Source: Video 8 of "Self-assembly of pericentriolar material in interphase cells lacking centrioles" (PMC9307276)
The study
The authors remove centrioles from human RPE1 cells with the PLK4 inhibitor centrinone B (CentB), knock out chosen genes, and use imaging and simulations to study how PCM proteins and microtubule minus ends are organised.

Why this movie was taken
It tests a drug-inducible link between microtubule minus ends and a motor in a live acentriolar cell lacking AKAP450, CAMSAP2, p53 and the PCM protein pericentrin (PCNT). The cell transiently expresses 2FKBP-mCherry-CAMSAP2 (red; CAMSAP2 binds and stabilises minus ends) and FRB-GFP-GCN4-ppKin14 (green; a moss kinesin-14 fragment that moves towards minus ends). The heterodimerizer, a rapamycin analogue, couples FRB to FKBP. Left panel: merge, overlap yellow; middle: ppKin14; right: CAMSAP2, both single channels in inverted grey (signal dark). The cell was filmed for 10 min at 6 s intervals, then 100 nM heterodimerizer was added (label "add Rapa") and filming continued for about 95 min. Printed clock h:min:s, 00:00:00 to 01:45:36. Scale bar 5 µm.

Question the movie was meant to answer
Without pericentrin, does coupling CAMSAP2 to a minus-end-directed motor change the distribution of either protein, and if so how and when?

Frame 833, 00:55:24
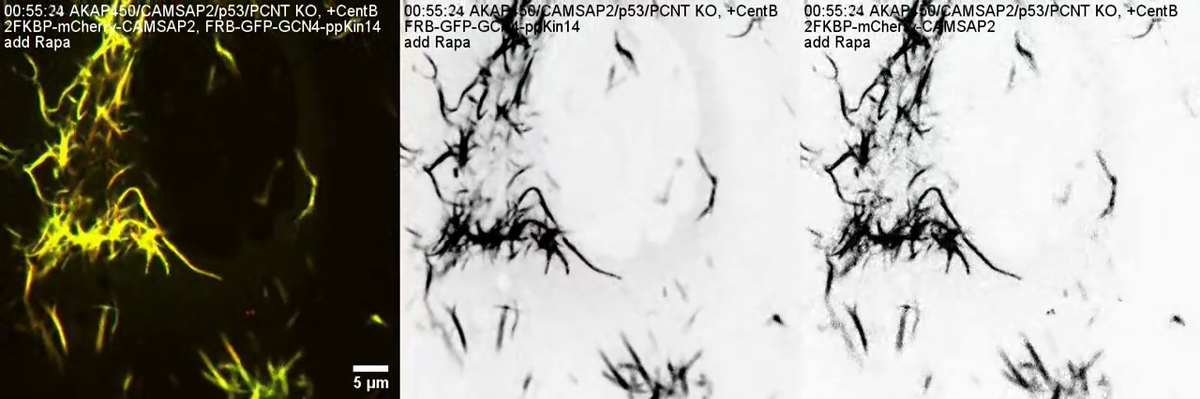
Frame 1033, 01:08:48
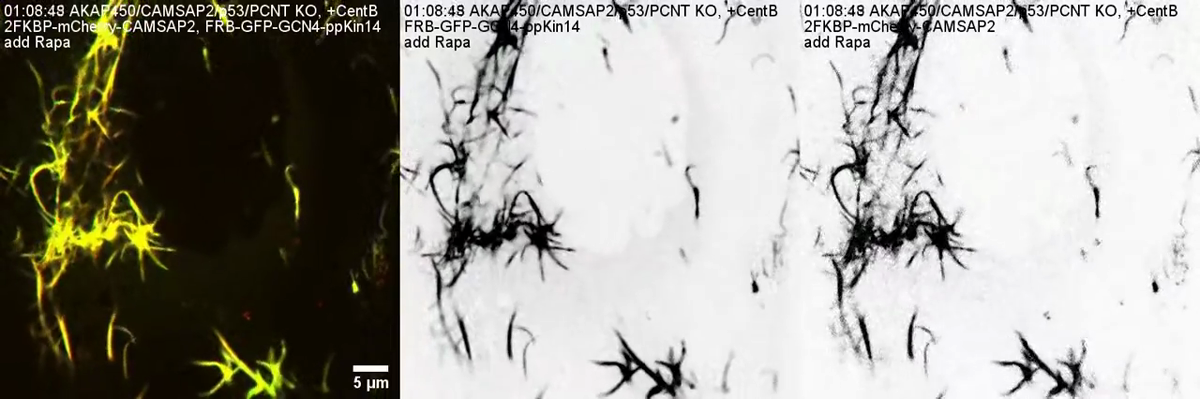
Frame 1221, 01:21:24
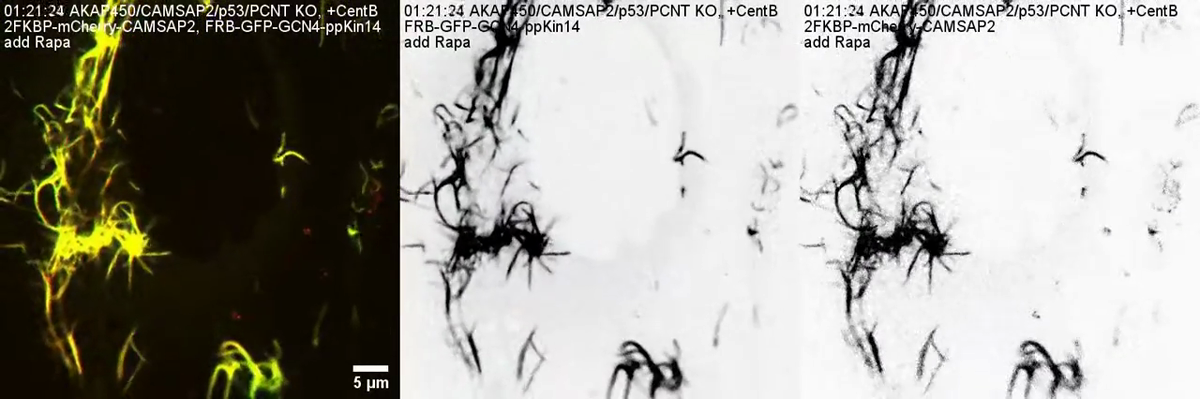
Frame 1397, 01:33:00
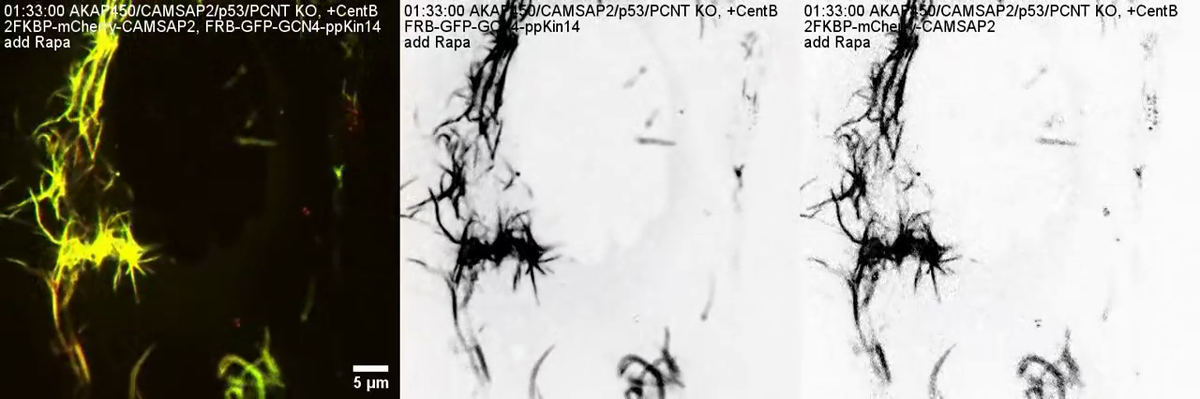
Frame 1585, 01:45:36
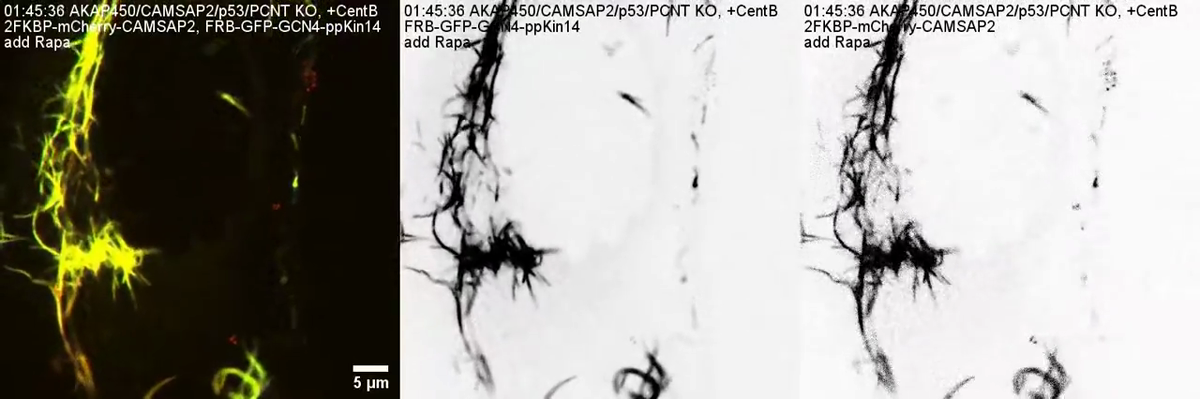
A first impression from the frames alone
A motor-loaded minus-end star curls into arches and then a partial ring instead of tightening. The frames show loose rods regathering into a few thick arms by about 01:06. The arms bend into joined arches by 01:15-01:21, then curl into overlapping loops and a partial ring by the end. In other work, pinned or circling microtubules in gliding assays form hooks and rings, so a similar mechanism is plausible here: ppKin14 keeps sliding bundles whose ends are held. This would be a different end state from an aster, stored bending in place of focusing. The background does not predict it, and it occurs in the same cell as a compacting core.

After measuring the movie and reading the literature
Motor-loaded microtubule star curls into hooks and arcs
In one star in one cell, after microtubule minus ends were coupled to a minus-end-directed motor, three of five visible arms folded into hooks or arches within about 15 to 20 minutes, resembling the curved bundles and 'whirlpool' rings that the same paper shows in fixed cells.

What is missing comes first. No inactive motor, cut arm, tubulin label, z-stack or second coupled movie exists here, so the cause cannot be tested. This is one star in one cell.

The curling itself is real. By about clock 01:03, loose rods below the nucleus had merged into a few thick, nearly straight arms. From about 01:07 they kinked, hooked and formed arches. Of about five visible arms, three folded and two on the right stayed nearly straight. The longest arm, the only one traced, went from a chord-to-contour ratio of 0.98-0.99 to about 0.72-0.76, with a late fitted radius near 2.5 um, in both channels. Automatic bend in that region rose from 0.02-0.03 to 0.18, on falling numbers of segments.

Several measurements cut the claim down. The star dims and blurs late while the core stays sharp, so the final 'partial ring' may be partly projection; the early hooks are sharp. Rods elsewhere on the right also bend more. The compacting left mass carries arched arms by frames 705-832, before the star curls. Curling is therefore not peculiar to this star, nor a clean alternative to compaction. Material at the right edge shifts by about 6 um while the hooks form, so retraction remains a serious rival, although that material later moves back while curling goes on.

One detail favours sliding. As the main tip hooks, a faint separate rod is drawn in and merges beside it within about two minutes. That is one of three folding events; the upper-left arm kinks with no visible capture. Kinesin-14 sliding is my preferred cause, at about even odds. Pinning and stored elastic bending are untested.

The source paper removes much of the novelty. Fig 7-figure supplement 2A shows this star straight-armed at 00:50:18 and hooked at 01:39:06, without comment. The authors report whirlpool-like rings in 20% of coupled cells that retain pericentrin and explain them by continued sliding. They show curved bundles in fixed cells lacking further PCM proteins. Their simulations show essentially straight microtubules. Motor-driven bundle bending is known in vitro, and spiralling of pinned filaments in simulation.

What is left as new is the live order of events and one capture event. The uncoupled CAMSAP2 movie shows only short rods, but it lacks the motor altogether. I rate this a new case of a known kind. A wider z-stack with tubulin, an inactive motor and several cells would decide it.

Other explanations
(1) Cell-edge retraction or cortical flow (about 0.3). For: right-edge red material shifts from x=393 to 348 (about 6 um) in frames 964-1132, when the hooks form, and rods elsewhere bend too. Against: the folding arms are on the far side from that edge; the left mass already had arched arms before this; the centroid also runs along the edge (y=280 to 81), so it is not a clean edge position; it moves back to x=359 at 1228 while the arms go on curling. The bottom edge is off field or not visible, so retraction there is untested. (2) Tilt or overlap in projection (about 0.12 for the whole effect; higher for the final ring). For: local late blur, shorter traced length 8.8-9.6 to 6.7-8.4 um. Against: kinks and hooks develop continuously while sharp. (3) Plus-end growth against an obstacle, dynein or organelle pulling (about 0.08): no label. (4) Display, compression or splice artefact: very unlikely (both channels).

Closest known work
Nearest: PMC9307276 (source; passages read, figures viewed): same constructs, fixed whirlpool rings and curved bundles, sliding explanation offered, this star's before and after states printed. Left as new: only the live order of events (bundling, kink, hook, arch), one visible rod capture, and curling in one star beside a compacting mass. PMC9730755 (passages read): bundles bend and buckle in vitro under kinesin-1; different motor, no cell, bundles 100-300 um. PMC12056559 (passages read): simulated pinned filaments on motor surfaces bend, rotate, spiral; mostly actin. PMC11268426 (abstract only): kinesin-14 bundles are extensile in vitro. PMC6533735 (abstract only): microtubules pivot into alignment by minus-end-directed motors in yeast. None of the 7 searches returned a live coupled minus-end star that curls; this is a limited search.

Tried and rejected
Focus artefact: rejected for early hooks, kept for the final ring. Global defocus and splice: rejected. My earlier statements that the compact core does not bend, and that bending separates star from core, are withdrawn: arched arms occur on the left mass. Star-specific bending: not supported. 'Two different end states': narrowed, since the left mass compacts yet carries arches. Rod capture as a general cause: narrowed to 1 of 3 folds. Arm width too placement-dependent. Red dots moved irregularly, so drift was not subtracted; chord/contour is unaffected. Closed final ring and 'at the cell edge': not shown, frame cuts the hub and the bottom edge could not be located.

